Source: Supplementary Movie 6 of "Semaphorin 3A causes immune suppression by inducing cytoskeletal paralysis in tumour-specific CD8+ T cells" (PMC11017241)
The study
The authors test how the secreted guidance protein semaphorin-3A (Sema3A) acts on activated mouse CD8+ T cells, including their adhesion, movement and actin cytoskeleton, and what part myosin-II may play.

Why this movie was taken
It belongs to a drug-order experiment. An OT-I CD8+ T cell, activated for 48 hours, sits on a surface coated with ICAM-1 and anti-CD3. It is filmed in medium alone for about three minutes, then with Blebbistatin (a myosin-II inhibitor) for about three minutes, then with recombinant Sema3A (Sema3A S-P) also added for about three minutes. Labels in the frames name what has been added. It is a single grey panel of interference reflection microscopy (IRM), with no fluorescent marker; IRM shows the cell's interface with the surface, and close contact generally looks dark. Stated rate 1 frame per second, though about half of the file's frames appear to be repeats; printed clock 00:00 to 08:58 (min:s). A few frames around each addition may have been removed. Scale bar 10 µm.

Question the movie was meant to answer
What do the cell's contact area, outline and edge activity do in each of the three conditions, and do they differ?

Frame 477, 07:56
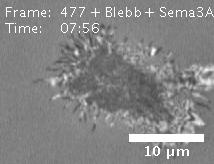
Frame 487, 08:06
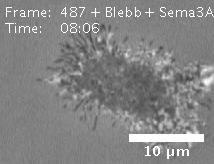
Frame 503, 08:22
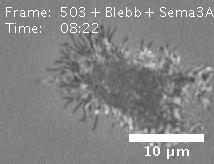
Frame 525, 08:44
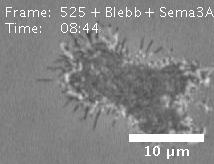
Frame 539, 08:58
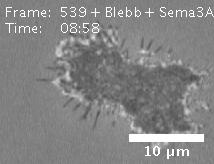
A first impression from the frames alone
Contact returns quickly over ground still crossed by anchored fibres. The front retreats between fixed fibre tips and then, from about 08:33, contact fills back between those fibres by 2-3 µm in seconds. At the rear, separate touchdowns along the old tether join into a dark arm and then a corner. Fibres may keep bonds and membrane in place, so return would be zipper-like rather than built anew. The co-location is seen; guidance and speed advantage are inference. If true, a T cell that lets go of a target could recover the same contact quickly.

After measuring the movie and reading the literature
Cell re-covers fibre-crossed ground; fibre guidance not shown
One T cell that had pulled back from a surface spread again over ground still crossed by its own anchored threads, but similarly thread-rich ground beside it stayed mostly empty and one other cell re-spread almost as fast where no threads were visible, so the movies do not show that the threads guide or speed the return.

What cannot be tested comes first: this is one event in one cell, without an actin or membrane marker and without fibre severing, so cause is open.

The event is real. After Sema3A is added to this Blebbistatin-treated T cell, the front pulls back and leaves a crown of dark, fixed fibres. From about frame 510 close contact spreads out again across that crown: in two upper-left sectors the edge moves from about 4.2 to 7.6 µm from the reference centre by frame 539, about 0.1 µm/s with bursts of 0.16 µm/s. At the rear, dark patches near the old tether merge into an arm and a corner. Frame repeats are not a concern in this decode.

The proposed zipper-like return along fibres is not supported. Of five front sectors with similar fibre cover (24-29% of the ground ahead), two re-filled by 74-86% and three by only 8-15%. Within the re-covered area, gaps next to fibres filled no sooner than gaps further off (rho -0.04), although this test is weak. The upper front appears as a band lying across the fibres. At the rear, overlap with old fibres comes largely from pixels that were already dark; newly dark pixels are not clearly above chance.

The one usable comparison cell is in Supplementary Movie 5. Shrunk by Sema3A, it re-spreads after Blebbistatin at 0.08-0.09 µm/s, with peaks to 0.15, over ground with no visible fibres, half of it not covered in the first three minutes, while its anchored rear tether stays unfilled. In that cell, rapid recovery did not need visible fibres.

Several measurements go the other way. Within Movie 6, fibre-bearing sectors that advanced were faster than bare ones (0.08 versus 0.047 µm/s). None of the four nearly bare sectors re-filled by more than 11% in the last 35 s. One of the unfilled fibre sectors started with its mask already far out, and another still gained 1.4 µm. Yet fibre sectors before frame 500 were on average receding, so the speed excess coincides with recovery and cannot be credited to the fibres.

The paper plots recovery of contact area (Fig. 5h,i) and says treated cells kept their activity; I found no mention of fibres. Lamellipodia overrunning adhered filopodia are known in fibroblasts, and respreading along retraction fibres in dividing cells. I conclude that this is most likely ordinary re-spreading over the cell's own fibres. Guidance is neither shown nor excluded; fibre severing, or many cells, would be needed.

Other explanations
(a) Fibres hold membrane and bonds and guide, permit or speed re-contact: 22%. For: the same-cell speed excess (0.08 versus 0.047 µm/s; 95th centile 0.127 versus 0.060) and no bare sector re-filling in this event (0 of 4). Against: fibre-bearing sectors before frame 500 had median -0.017 µm/s (100 of 146 windows), so the excess tracks the recovery phase; 3 of 5 fibre sectors mostly unfilled; Movie 5. (b) Memory of earlier contact (substrate footprint) rather than fibres: 8%. For: the front ground had been contacted earlier in Movie 6, and 51% of Movie 5's new area had. Against: 49% of Movie 5's new area had not. (c) IRM effect, membrane already close and dropping by tens of nm, or fibres scored as contact: 5%. It affects the rear's apparent start and single-ray traces, but not the cleared front sheet at frames 534-539.

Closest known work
Nearest: PMC4167701 (opened at passages): fibroblast lamellipodia advance along and overrun adhered filopodia shafts, in under 20 s for some, and can pause at their distal ends; the same kind of front event, but fibroblasts on fibronectin with an integrin marker. PMC7614879 (opened at passages): cells leave retraction fibres on mitotic rounding and daughters respread along them into the mother's footprint; same idea as the proposed meaning, but mitotic, non-immune cells. PMC8257581 (opened at passages): cells leave long-lived footprints that ease spreading and attract return; trajectory scale, not fibres. Left as new: only the setting, one Blebbistatin- and Sema3A-treated T cell. No T-cell report surfaced in titles and abstracts, which is a limited search.

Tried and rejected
The first edge tracker on single rays counted fibres as contact (false jumps of about 5 µm); its numbers favoured fibres (10-s advance above 0.8 µm in 37% of fibre windows versus 2% of bare ones) but were discarded for that reason in favour of opened masks and sector averages. Sector masks still flicker by about 1 µm at 160-190°, so those sectors carry less weight. Rear overlap looked strong until already-dark pixels were removed. Movies 1, 2 and 4 viewed but not usable. The last literature search was refused as over the limit.

